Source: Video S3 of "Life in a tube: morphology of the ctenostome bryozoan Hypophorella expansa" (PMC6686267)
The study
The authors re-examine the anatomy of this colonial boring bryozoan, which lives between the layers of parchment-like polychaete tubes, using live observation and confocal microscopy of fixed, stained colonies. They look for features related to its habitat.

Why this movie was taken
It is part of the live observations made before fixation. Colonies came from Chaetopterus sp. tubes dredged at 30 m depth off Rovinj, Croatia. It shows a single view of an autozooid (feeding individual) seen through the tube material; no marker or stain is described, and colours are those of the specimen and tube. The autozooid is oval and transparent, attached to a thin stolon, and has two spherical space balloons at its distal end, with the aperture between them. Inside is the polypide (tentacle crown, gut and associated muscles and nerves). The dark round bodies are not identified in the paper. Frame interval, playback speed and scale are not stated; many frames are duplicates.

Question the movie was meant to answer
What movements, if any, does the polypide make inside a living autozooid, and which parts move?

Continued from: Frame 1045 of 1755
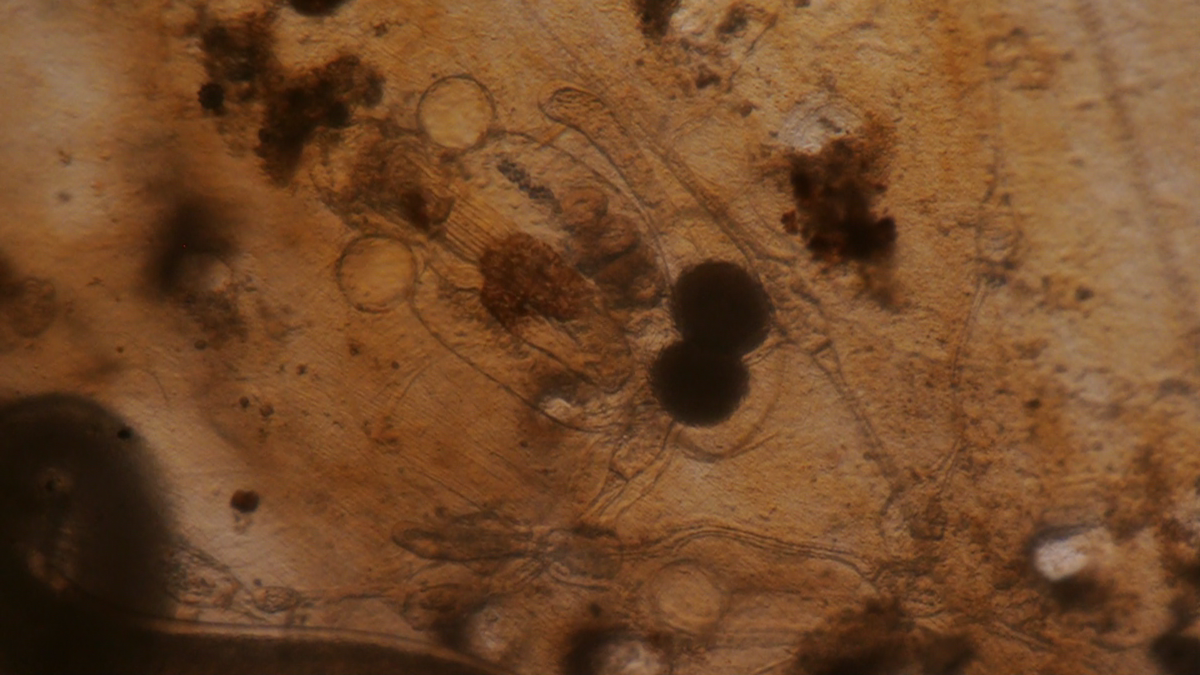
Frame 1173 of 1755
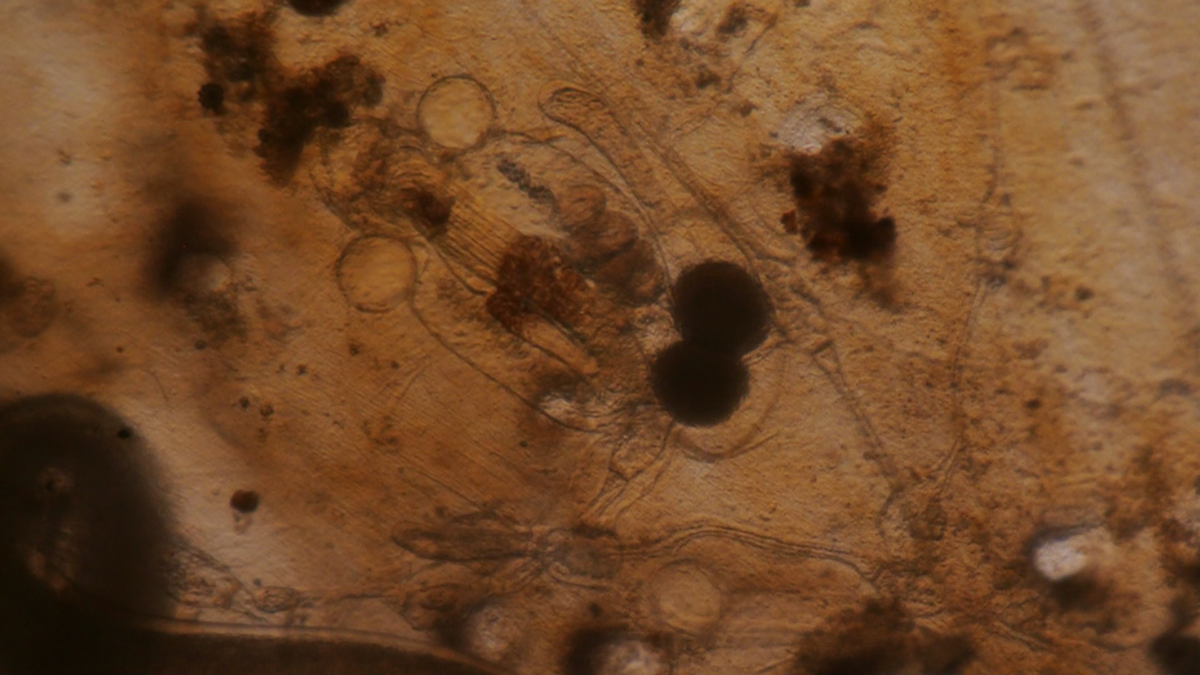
The retracted polypide returns from its third push by a slow slide broken by abrupt tugs. The brown gut region, probably stomach or caecum, completes its advance near frame 1060, then slips smoothly proximally. At frame 1120 gut and apertural tissue jerk inward together within about three frames, and nested curved folds appear at once in the apertural wall. Smaller tugs follow near frames 1129, 1147 and 1168. After each, the dark apertural tissue drifts back outward before the next, while the distal edge of the gut keeps easing deeper. The neighbouring lobes jump distally at the larger tugs, opposite to the gut, then slide back.

This pattern of sudden pulls and slow recoveries probably reflects a short series of retractor twitches, perhaps joined by apertural muscles, working against coelomic pressure and tissue elasticity. Retractors are the muscles that withdraw the polypide in bryozoans generally (PMC7317743). The tugs are unevenly spaced, so nothing here shows a fixed rhythm. The parallel strands, probably folded tentacles, straighten and sharpen as the gut withdraws. The cystid and balloons hold still, and no tentacles emerge.

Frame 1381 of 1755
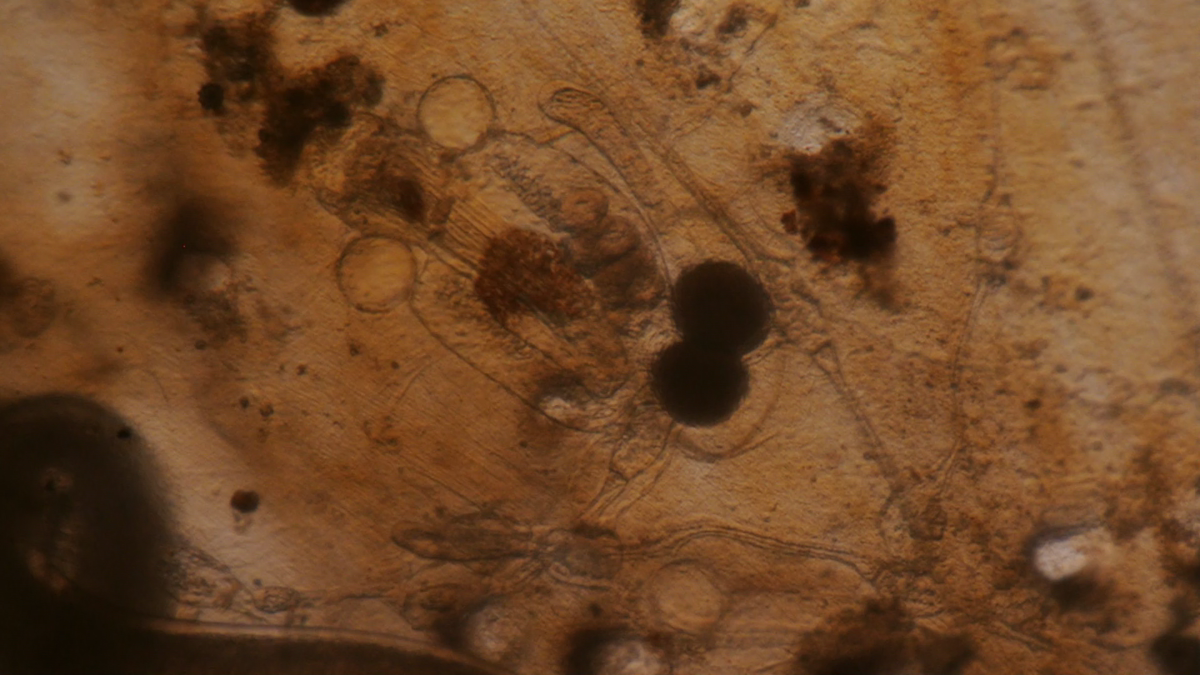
The retracted polypide makes a fourth push toward the aperture, the clearest so far, after finishing its withdrawal. One more inward tug comes near frame 1183, and the brown gut region, probably stomach or caecum, reaches its deepest position near frame 1200. It then creeps slowly distally and rounds up, takes a small quick step forward near frame 1320, and pauses. From about frame 1378 a stronger push begins. The gut shifts distally and the dark apertural tissue moves outward faster, peeling away from the small brown body, which stays in place, so that a short band of strands appears between them.

As this push begins, the comb-like elements on both flanks, compact and dark beside one balloon until then, spread into separate, finer, wavy elements. Neighbouring structures stay in focus, so this is a real change. In the overview recording of this species (Video S2), a similar row spreads just before and during full protrusion and closes again after retraction. These elements are therefore probably parietal muscle bundles at work, raising coelomic pressure as the retractors slacken, although passive displacement cannot be ruled out. The cystid has not yet narrowed, and no tentacles emerge.

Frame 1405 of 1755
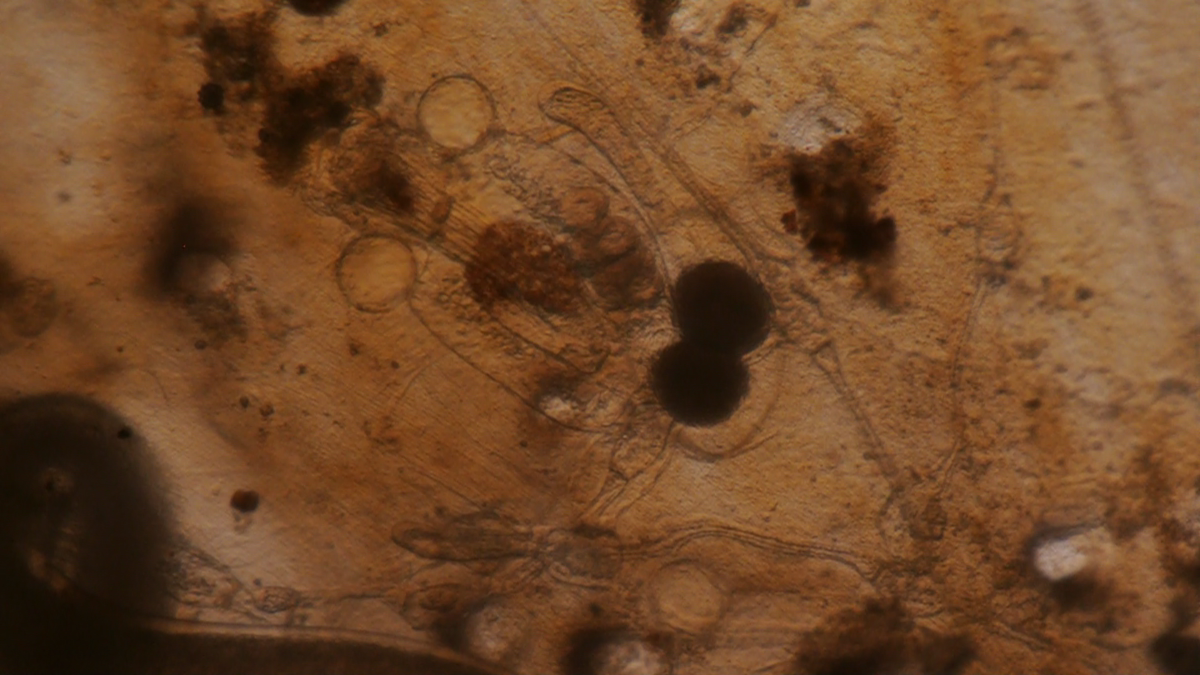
The polypide keeps advancing and makes the larger part of the fourth push. The movement starts fast and slows steadily. The brown gut region, probably stomach or caecum, moves distally by about a sixth of a balloon's diameter and becomes smoother and rounder, while the dark apertural tissue shifts outward and its folds soften. The small brown body between them stays almost still, so the strands linking it to the gut, probably folded tentacles, shorten.

A burst of coelomic pressure that fades, or retractors that yield and then take up the load, would explain the slowing. The neighbouring gut lobes hardly move, so the polypide is not sliding as a rigid unit, and the gut's own wall may also change shape. The pale band proximal to the gut remains visible during this advance, which weakens my earlier reading that it disappears when a retractor slackens; it could be a gut part. The comb-like elements on both flanks stay spread and wavy throughout, so probable parietal bundles remain altered for the whole advance. The cystid walls have only begun to draw inward, by a barely measurable amount, and no tentacles emerge.

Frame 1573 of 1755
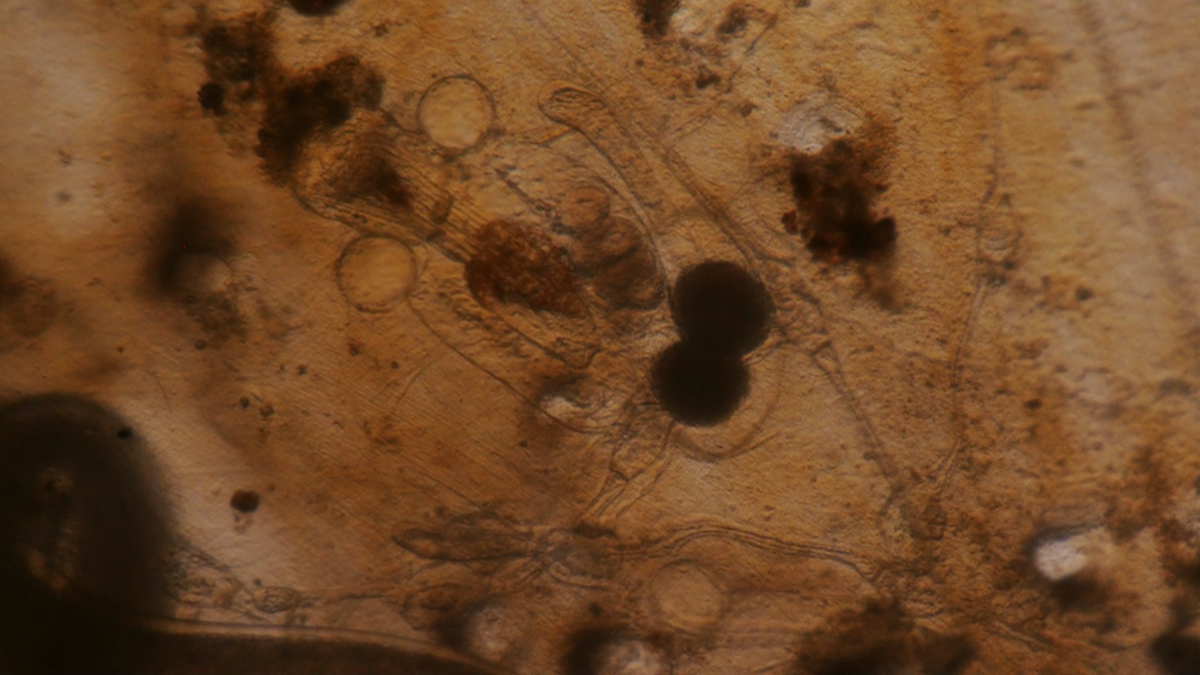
The polypide completes its fourth push and settles, still retracted, while the cystid slowly narrows. The advance ends near frame 1440. The brown gut region, probably stomach or caecum, then regains its drawn-out proximal end while its distal edge and the small brown body stay in place, so it lengthens more than it withdraws. The parallel strands, probably folded tentacles, sharpen. At the distal end, the apertural wall smooths into a pale, thin-walled bulge around a dark, funnel-like core, probably the vestibule held partly outward by residual coelomic pressure.

The comb-like elements on both flanks close up again between about frames 1408 and 1430, and the row beside one balloon thins to a fine line. Meanwhile both side walls of the cystid draw inward, reducing its width by about 2 percent by the end, while the balloons keep their size and place. This is the first clear change in the body wall, but it lags behind the push, so it did not drive it. It could follow from tissue having moved outward, or from the flat cystid bulging toward the tube layers and stretching the presumed parietal bundles thin. No tentacles emerge.

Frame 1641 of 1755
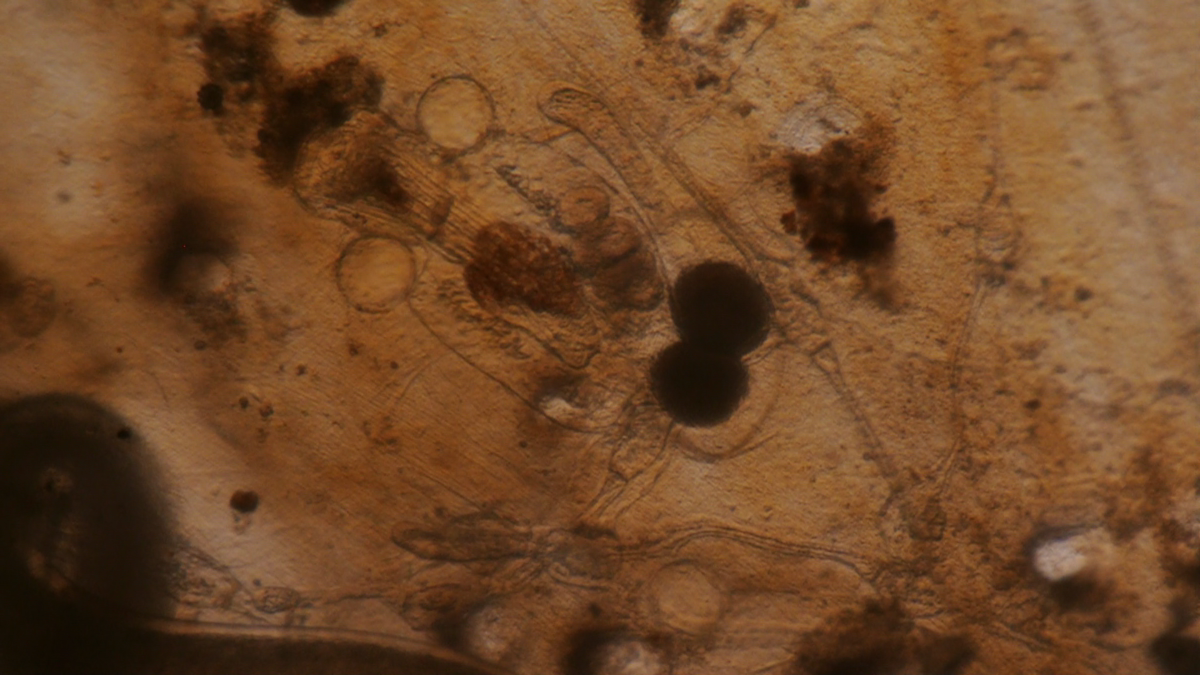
The polypide holds its retracted position almost motionless, but the cystid around it slowly regains width. The side walls move back outward and recover about two-thirds of the earlier narrowing. The brown gut region, probably stomach or caecum, keeps its place and drawn-out proximal end. The neighbouring gut lobes keep their creases, with no travelling contraction, and the parallel strands, probably folded tentacles, stay straight. The apertural wall also remains a thin-walled bulge around its dark core, so the zooid can hold the vestibule partly outward without advancing the gut.

The comb-like row beside one balloon thickens again from a fine line into distinct elements, gradually and together with the widening, before any clear change of focus. Body wall and presumed parietal bundles therefore change in step, as expected if those muscles span the cystid and are stretched or slack according to its shape; active change in their tension is equally possible. The polypide does not respond, so the change in shape is probably gentle, or balanced by retractor tone. No tentacles emerge.

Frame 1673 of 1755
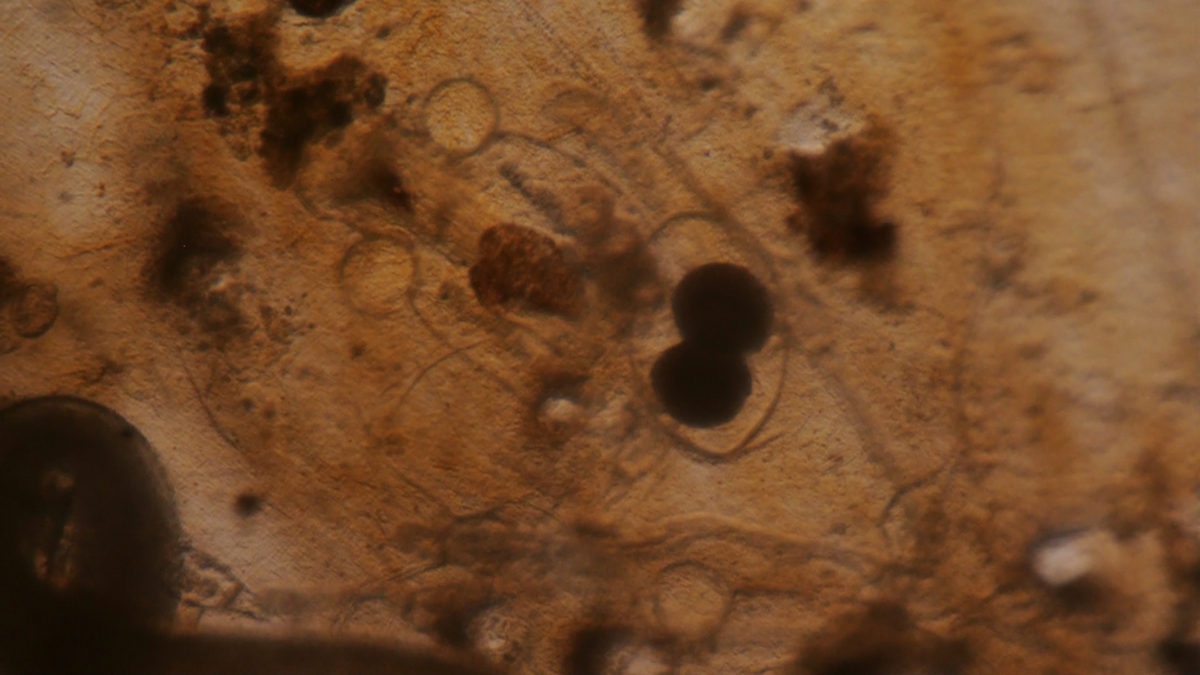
The polypide shows no movement of its own here. It stays retracted and at rest while the view drifts slightly in focus and then, in the last step, jumps to another depth, blurring the tentacle strands, gut lobes and apertural wall together with material outside the zooid. The brown gut region, probably stomach or caecum, looks shorter and more compact, but this is probably a different optical level through a thick organ, not contraction. The comb-like elements first sharpen with the drift and then blur, so their state cannot be followed further, and any last widening of the cystid is equally hard to separate from focus.

The new depth reveals how the two opaque spheres are housed: a thin, rounded, transparent envelope, only faintly traceable before, now encloses both. The envelope sharpens as most of the polypide blurs, so it probably lies largely above or below the gut. This qualifies my placing of the spheres simply near the zooid's proximal end; they could occupy a separate chamber or belong to another organism overlapping the zooid. Their stillness through every push fits mechanical independence from the polypide, but their identity remains open.

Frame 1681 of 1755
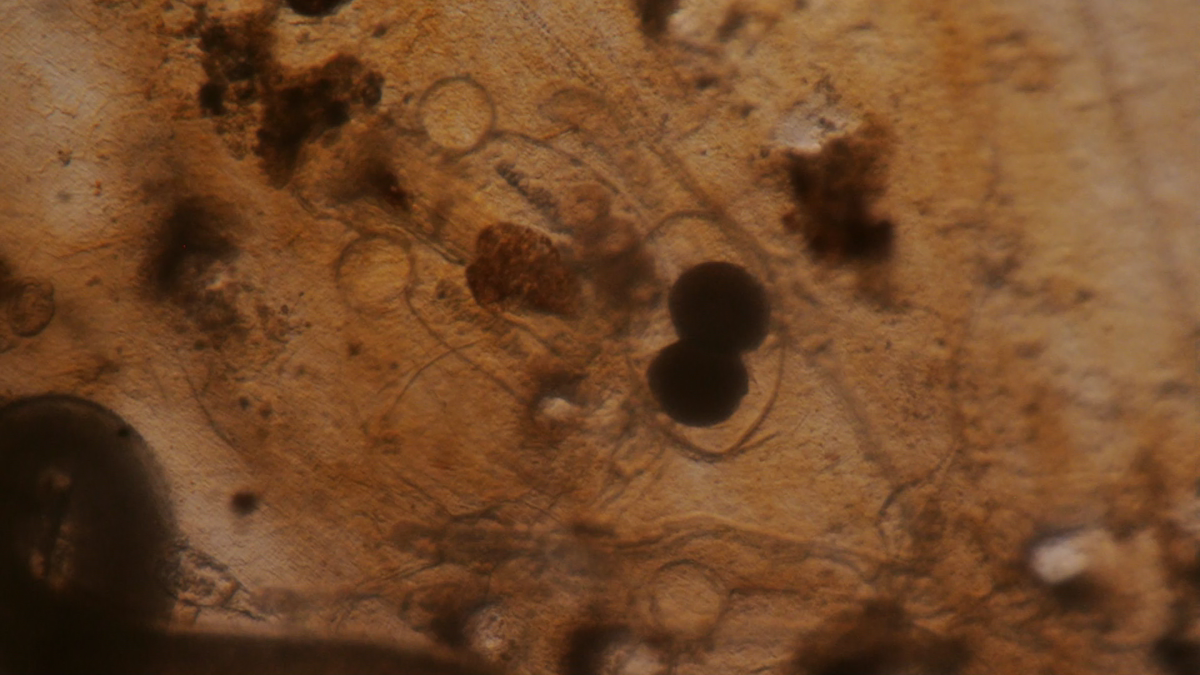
The polypide stays retracted and shows no movement of its own. The brown gut region, balloons, opaque spheres and even debris outside the zooid shift together by the same tiny amount, so the specimen or stage moved rather than any muscle pulling on the gut. The brown region keeps its compact outline, and no tentacles emerge.

Slight refocusing makes the gut's granular texture, the balloon rims and the comb-like elements crisper. The comb-like row regains definition here without any push, so its sharpness in this interval reports only focus. The earlier spreading during the fourth push is different: its elements changed position and form while nearby structures stayed sharp.

The thin envelope still encloses both spheres and shows no contraction or deformation. It remains visible as the gut sharpens, so its depth separation from the gut may be modest. Whether it is a chamber of this zooid or a separate organism remains open.

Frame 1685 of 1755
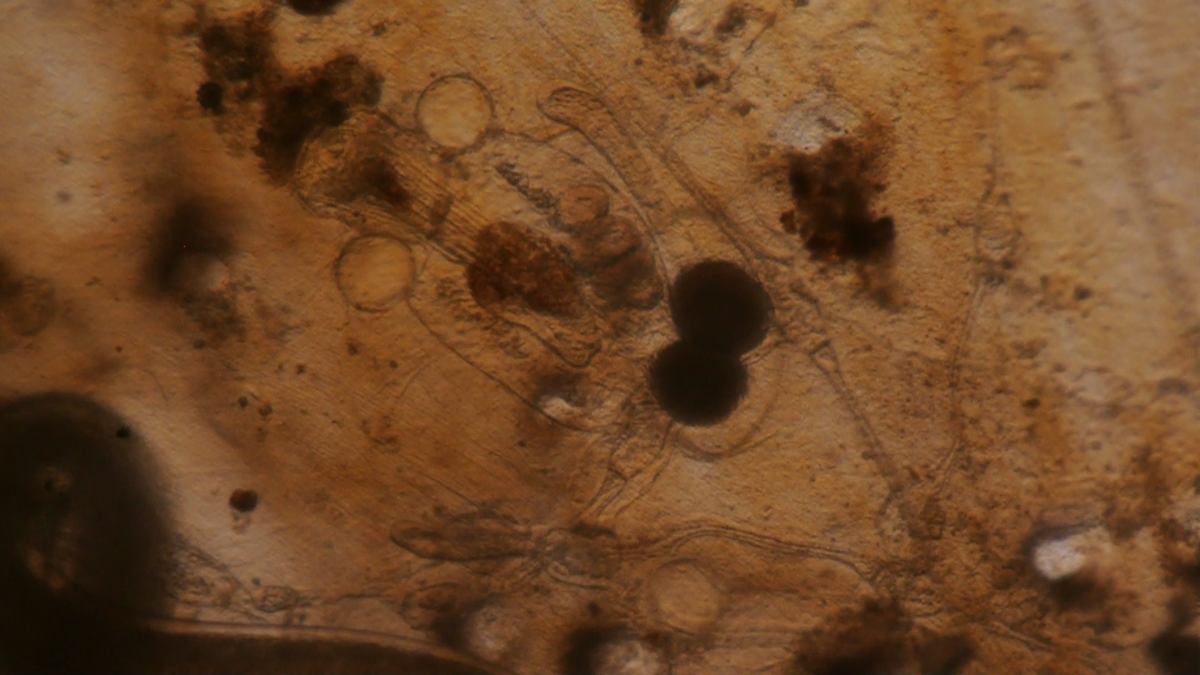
The polypide is still retracted and makes no clear movement of its own; the focal plane has returned to the zooid's depth. The parallel strands, probably folded tentacles, are again straight behind the dark apertural core. The gut lobes regain their creases, and the brown region, probably stomach or caecum, shows its drawn-out proximal end again, much as in the quiet hold before refocusing. Its compact outline was therefore an optical section, not contraction, and the polypide probably kept its resting position throughout.

As the polypide and cystid wall sharpen, the envelope around the two spheres fades to a faint arc and the spheres' edges soften. Spheres and envelope thus share a focal level distinct from most of the polypide, which corrects my suggestion that their depth separation might be modest. This favours a separate body overlapping the zooid, though a chamber of the zooid is not excluded. Slender tubes now clearer alongside and proximal to the zooid are probably stolons of the colony.

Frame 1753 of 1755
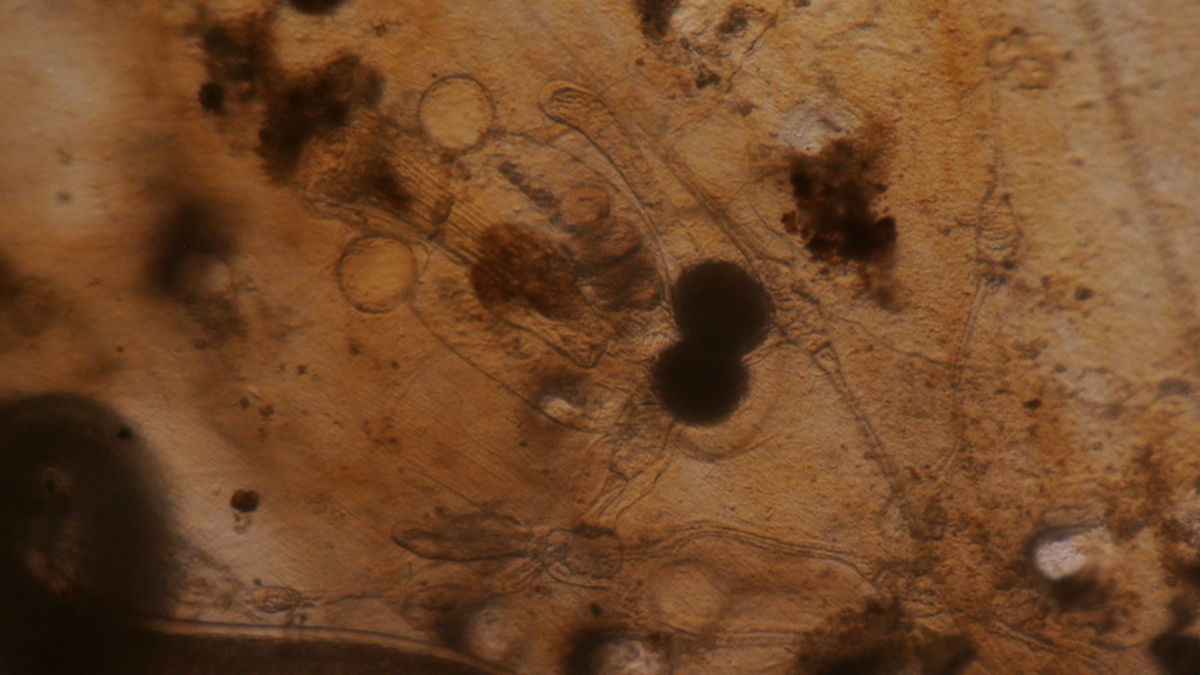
The polypide ends the movie at rest, retracted, with no push or withdrawal in this interval. An early slight refocus deepens the creases between the gut lobes and softens the comb-like elements. After that, the brown gut region, probably stomach or caecum, keeps its drawn-out proximal end, and the parallel strands, probably folded tentacles, stay straight. The gut's tiny offset is hardly more than that of the opaque spheres, so it gives no evidence of muscle pull. The comb-like row is compact and the cystid has its original width again, so the changes that followed the fourth push are reversible.

Over the whole movie, the polypide alternates long rests with short advances, and with abrupt inward tugs that often come in series and relax slowly. The apertural wall also folds and opens on its own. The balloons hold still, and the cystid keeps its width except for a slow, slight narrowing and recovery after the largest push. Retractor twitches against coelomic pressure probably drive the shifts, apertural muscles the folding, and probable parietal bundles, seen changing form on both flanks, the largest push. No tentacles ever emerge, so feeding is not shown.

